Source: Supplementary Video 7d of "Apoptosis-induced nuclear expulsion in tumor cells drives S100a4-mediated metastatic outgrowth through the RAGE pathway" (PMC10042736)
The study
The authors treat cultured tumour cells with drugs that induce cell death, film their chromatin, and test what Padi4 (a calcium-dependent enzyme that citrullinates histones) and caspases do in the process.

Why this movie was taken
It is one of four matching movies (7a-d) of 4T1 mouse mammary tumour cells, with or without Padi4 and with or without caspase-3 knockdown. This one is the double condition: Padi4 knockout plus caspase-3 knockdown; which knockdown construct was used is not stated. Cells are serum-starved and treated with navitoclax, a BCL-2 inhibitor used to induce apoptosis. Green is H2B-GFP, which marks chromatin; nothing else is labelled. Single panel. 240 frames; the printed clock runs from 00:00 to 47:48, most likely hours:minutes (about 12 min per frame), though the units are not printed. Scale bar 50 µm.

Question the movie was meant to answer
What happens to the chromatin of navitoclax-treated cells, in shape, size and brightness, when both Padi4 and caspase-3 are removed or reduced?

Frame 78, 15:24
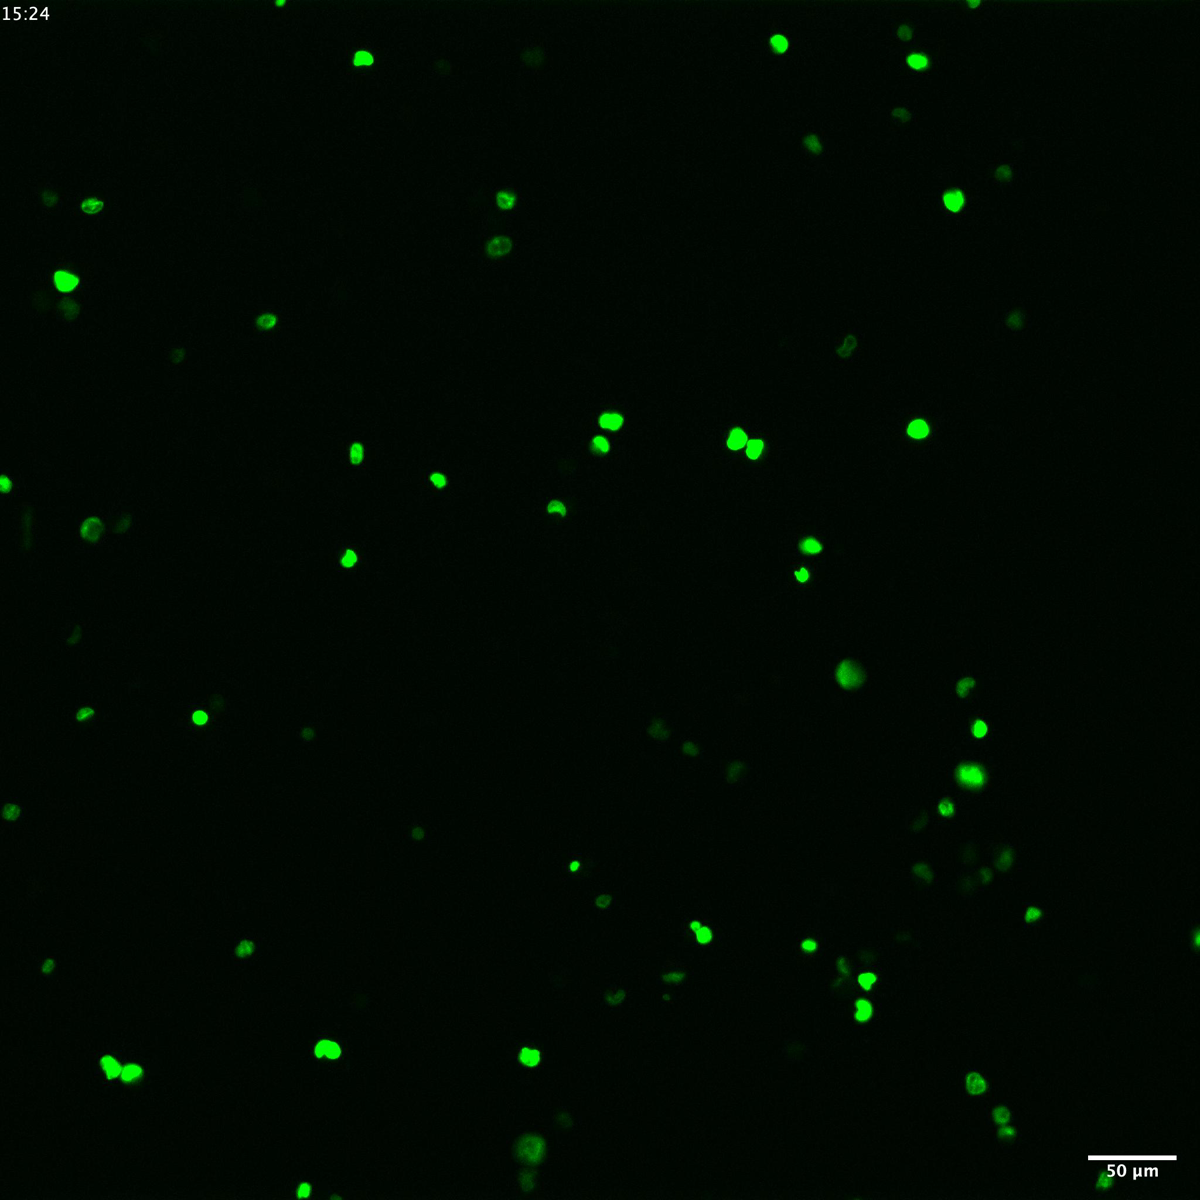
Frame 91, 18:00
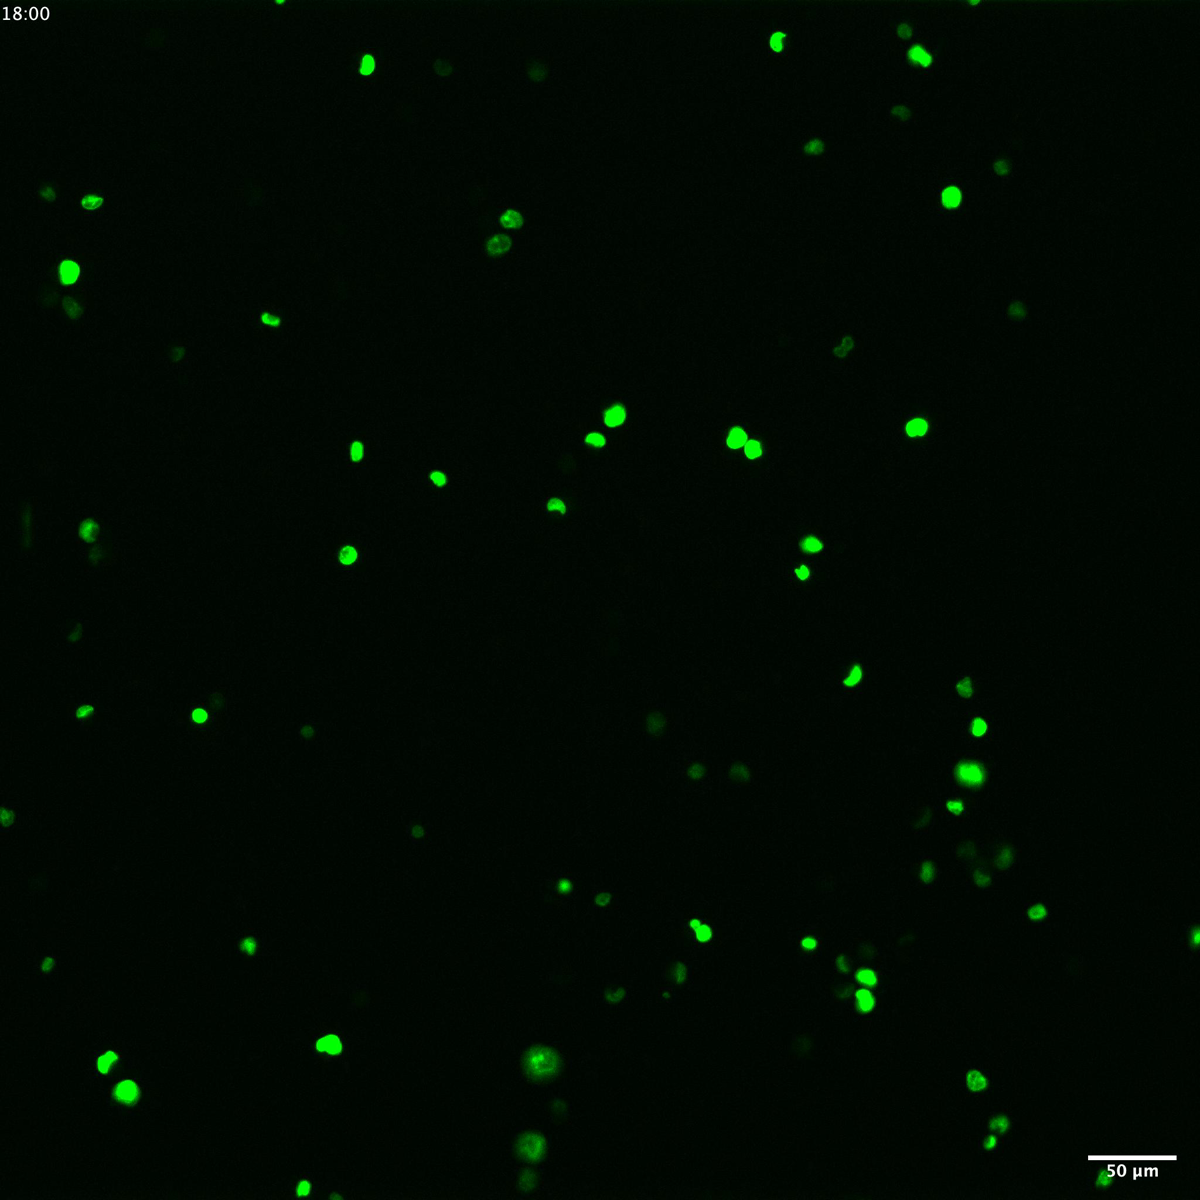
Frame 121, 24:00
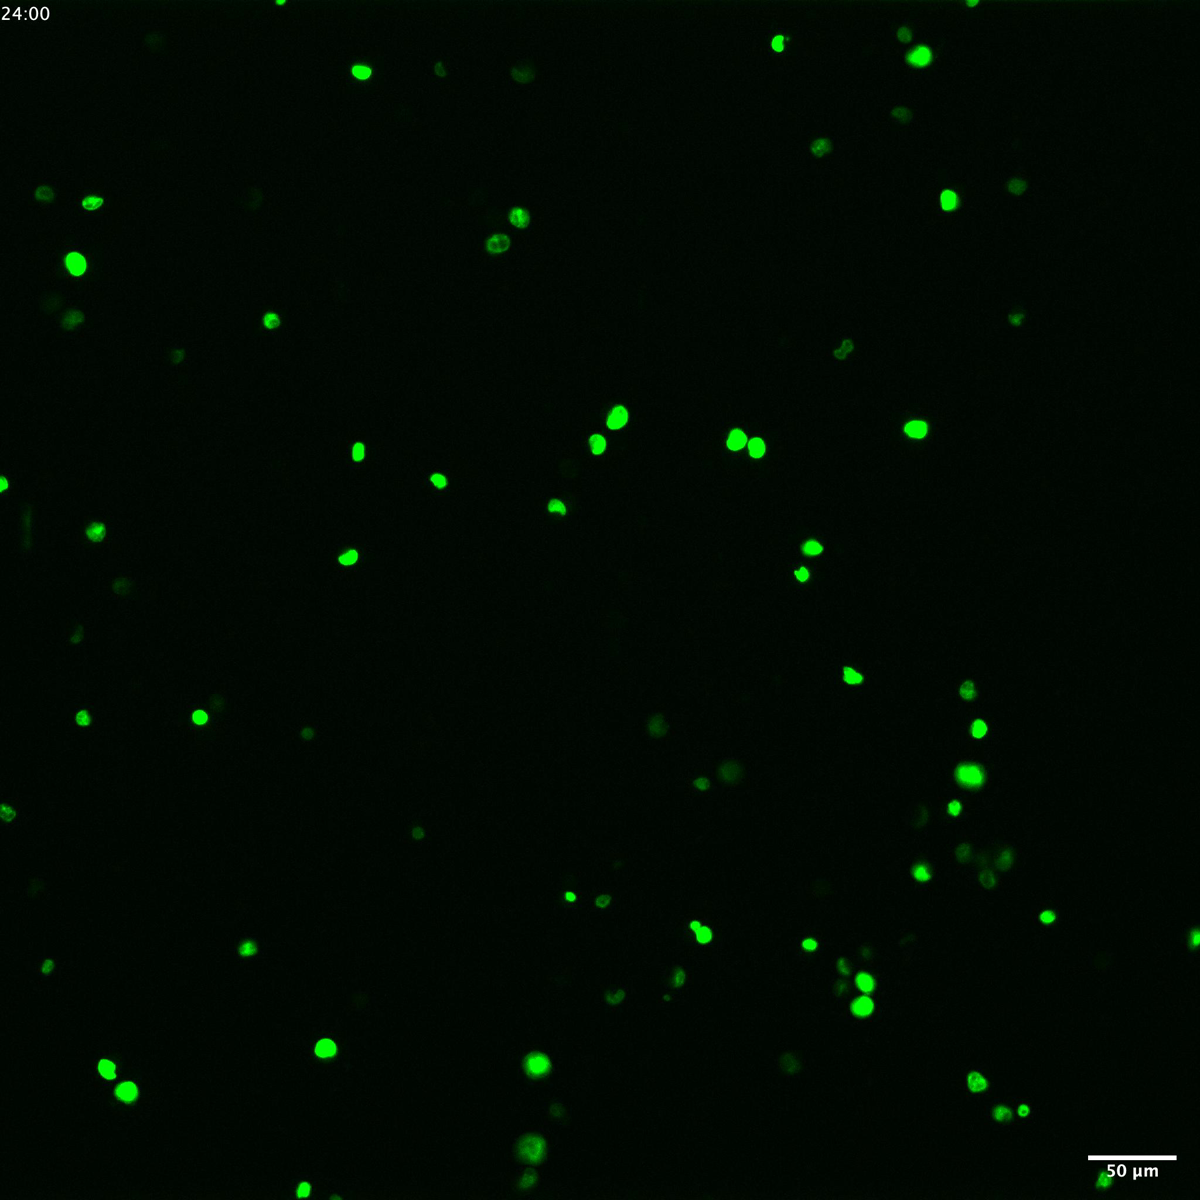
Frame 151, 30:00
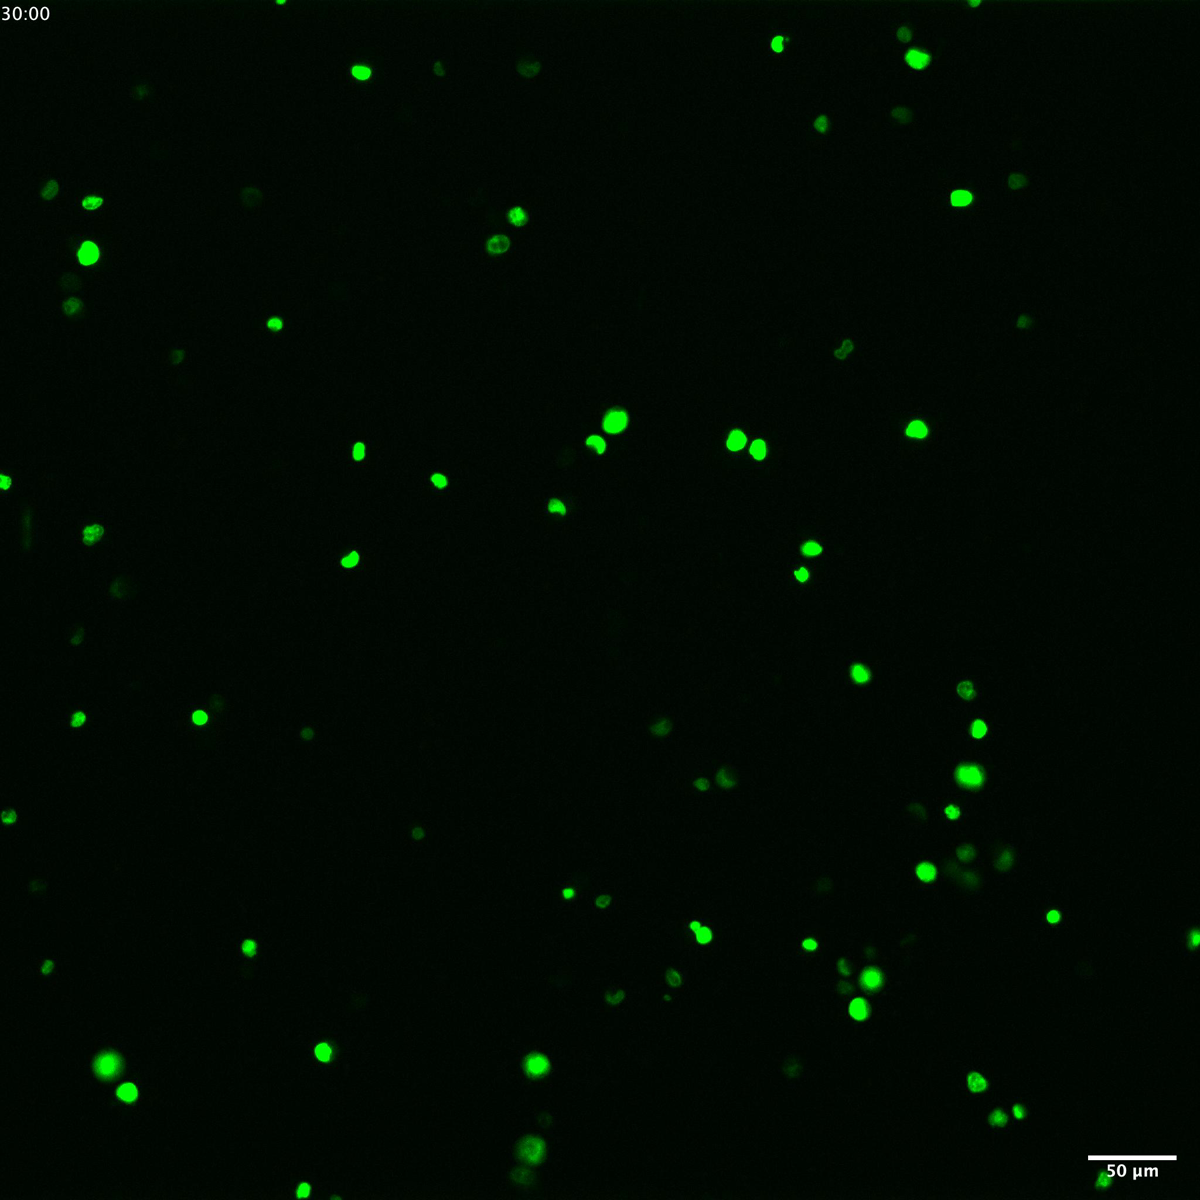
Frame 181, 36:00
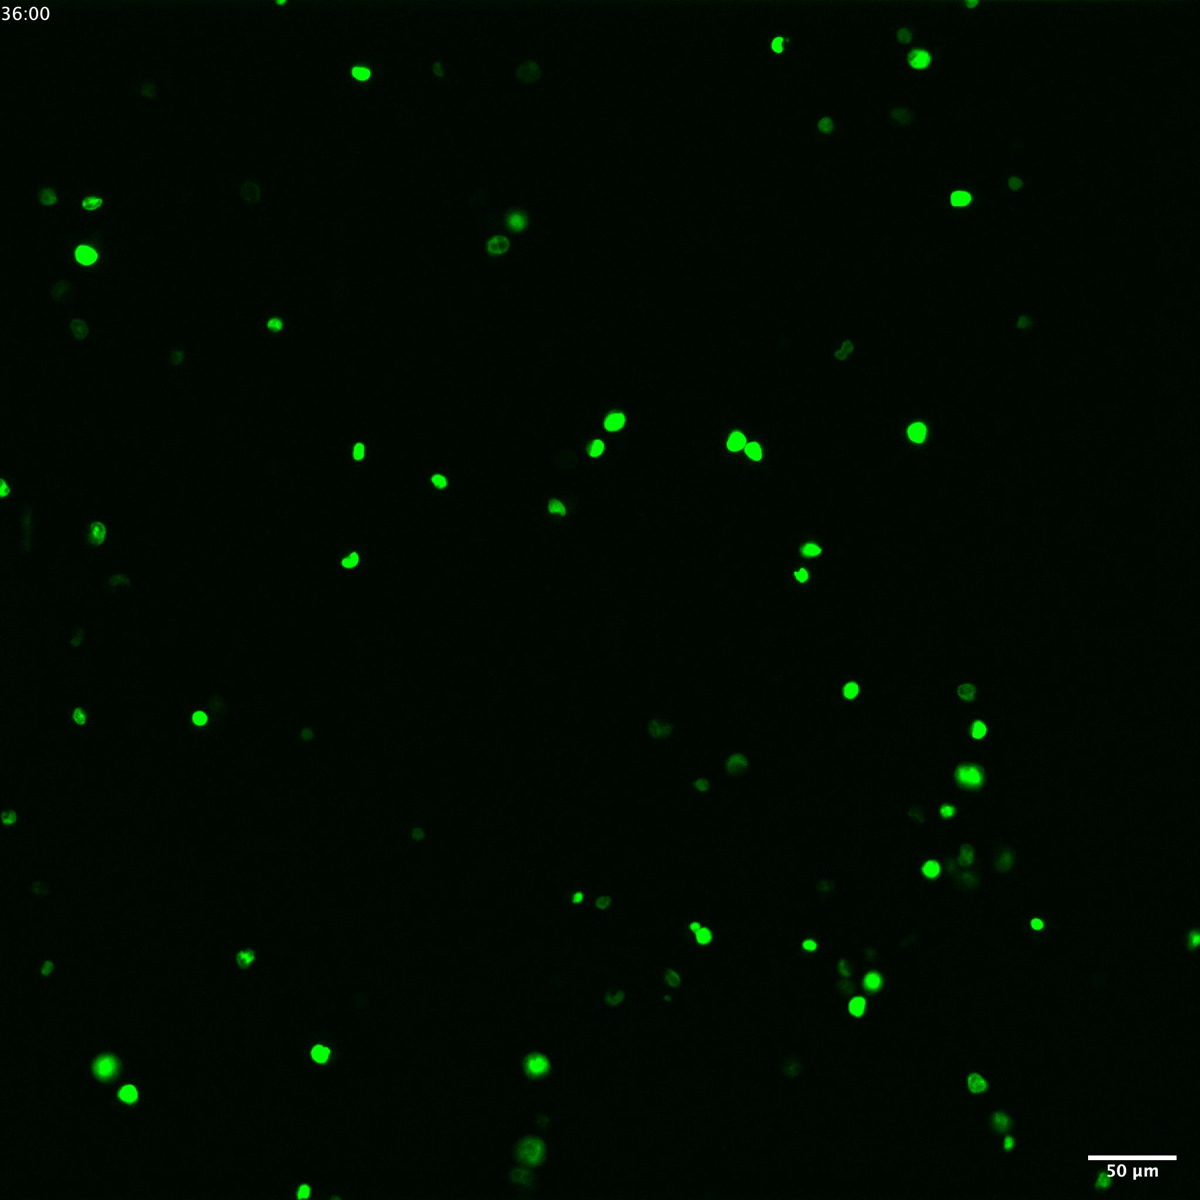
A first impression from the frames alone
A nucleus briefly opens into a wide textured body, then is compact and stays in one place. Seen: compact at 24:00; at 24:24 it looks clearly wider, with uneven chromatin and a rim; by 25:48 it is compact again. It then keeps almost the same position in the sampled frames to the end, whereas it shifted and changed outline before. My notes missed this. Inference: the opening resembles the 17:36 event near the bottom, so a short swelling pulse may accompany the moment a cell stops. If so, 12-minute sampling would miss many pulses, and nuclei that end compact may have opened first. A brief water influx or calcium rise at membrane failure, followed by collapse of the chromatin, could do this without Padi4. A cell flattening, rolling or leaving focus for one or two frames is the main alternative.

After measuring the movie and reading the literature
A few dying nuclei swell, shrink, then freeze
In one movie of drug-treated mouse tumour cells lacking Padi4 and with reduced caspase-3, three clearly resolved nuclei suddenly swelled 1.6 to 2.2-fold, shrank back to near their old size within about two hours and then stayed still, probably as the dying cell broke open, but most nuclei stopped without a visible swelling.

First, what failed. A swelling pulse is not a general feature of stopping. Across 39 automatically detected stops, only 6 had an area peak of at least 1.3-fold (3% of earlier windows did), or at most 9 after hand correction, and the median was 1.05 against 1.03. Membrane failure, water entry and calcium could not be tested in a movie with H2B-GFP alone.

The reported event itself is real. The upper-right nucleus is small and keeps changing outline for 24 hours. At frame 122 its area goes from 465 to 920 px and a rim, foci and gaps become visible. It shrinks smoothly, with a half-time of four frames, to 1.06 of baseline after ten, then keeps its place and almost its outline to the end. Sharp texture argues against defocus, smooth shrinkage with a fixed outline argues against rolling, and nuclei that were already still show no jump at that time. Its frame-to-frame change was already mostly below the test threshold from about frame 91, so the pulse marks the last movement rather than the start of slowing.

Eight other selected nuclei swell at least 1.46-fold at their stop. Of all nine, four return to or below baseline and five remain raised; four are blurred. Three are both resolved and fully reversible: the target, 614 and 848. At least six other nuclei stop sharply with no visible opening. Pulses as short as the one at 614 could be missed at 12-minute sampling, but that is inference.

In 7b (caspase-3 reduced, Padi4 present) one of six inspected nuclei opens, recompacts and stops. In 7a four openings are still large after nine frames, although two look smaller much later. In 7c none of six inspected jumps is an opening. In 6d, the same double condition in EO771, nine of ten inspected stay at least 1.55-fold after eight frames. Reversal is therefore neither a rule of this genotype nor evidence that Padi4 keeps chromatin open. Each condition is one field.

Terminal lysis fits best: the cell stops, chromatin opens and then recondenses. The opening, the timing and the reversal in three nuclei are seen; the cause is inferred (about 60%). The paper reports rapid chromatin expansion, 15-20% false positives in Padi4-knockout cells and lysis of those cells, but I found no description of this reversible pulse in the text or in Fig. 2 and Ext. Data Figs 2-3. Nuclear swelling in necrosis is known. What is left is a small caution: a maximum-gradient score should be paired with a persistence test.

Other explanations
1. Rolling, flattening or tilting of a lens-shaped nucleus (about 6% for the target). For: crescents and discs alternate before the stop; 12 px centroid shift. Against: largest area in the printed earlier frames 569 px against 920, and the only jump above 1.45x that the scan found for this nucleus is at 122; smooth shrinkage over 8+ frames with fixed outline.
2. Defocus or lifting (about 3% for the target). Against: detail sharpens. It remains a serious rival for 109, 541, 966 and 805, which are blurred.
3. Display saturation. It hides texture in compact nuclei, so similar texture may exist before and after; it cannot produce the outline change.
4. Nuclear expulsion, the paper's phenotype (about 5% as the cause). Against: Padi4-KO label, bounded body, recompaction. For: onset is equally sudden, and 5 of 9 pulses here and 9 of 10 in 6d stay enlarged despite the KO label. Knockout completeness was not tested here.
5. Mitosis (under 1%): no plate or daughter nuclei.
6. Necroptosis or another regulated necrosis as the cause of membrane failure: compatible, cannot be separated.

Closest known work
Nearest opened: PMC10042736 (source): sudden chromatin area increase in dying H2B-GFP cells; there called Padi4-dependent and lasting. Left as new: a few resolved nuclei that open and return to their former area at the final stop, in Padi4-KO/caspase-3-KD 4T1 (3 nuclei) and caspase-3-KD 4T1 (1 nucleus). PMC10657445 (opened at passages): swelling activates NINJ1 and late membrane permeabilisation, including secondary necrosis; no nuclear-area trace in the passages read. PMC11018778 (opened at passages): caspase-independent death under BH3-mimetics; no nuclear pulse in the passages read. PMC4629133 (abstract only): necrosis described as membrane rupture with nuclear and cellular swelling, so the general kind is known. PMC3599614 (abstract only): time-lapse nuclear dyes in dying neurons, not checked for size. Five searches of titles and abstracts found no paper with this exact sequence; that is not proof of absence.

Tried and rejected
First crop was off by 84 px because the sheet title was counted. The stop-aligned population test came out against a general pulse (median 1.05 against 1.03). 7c area jumps (7 of 39 stops at or above 1.3x): the 6 inspected are clusters, merges or fragments. The 764,440 ratio is invalid because the baseline includes a touching neighbour; 605,901 and 77,330 are unsafe (linking, dim signal); 974, 358 and 55 reach only 1.25-1.26x. Integrated signal rejected because compact nuclei are clipped. 7a 1155,172 is fragment scatter; 7b 1059,1045 keeps moving. The jump at 512,209 f117 is a one-frame blur followed by continued movement, which shows that focus loss looks different. The 6d scan gave 93 jumps in 437 tracks, but that total includes merges and fragments and is not used as a rate. Padi4 as the switch for lasting opening: withdrawn.

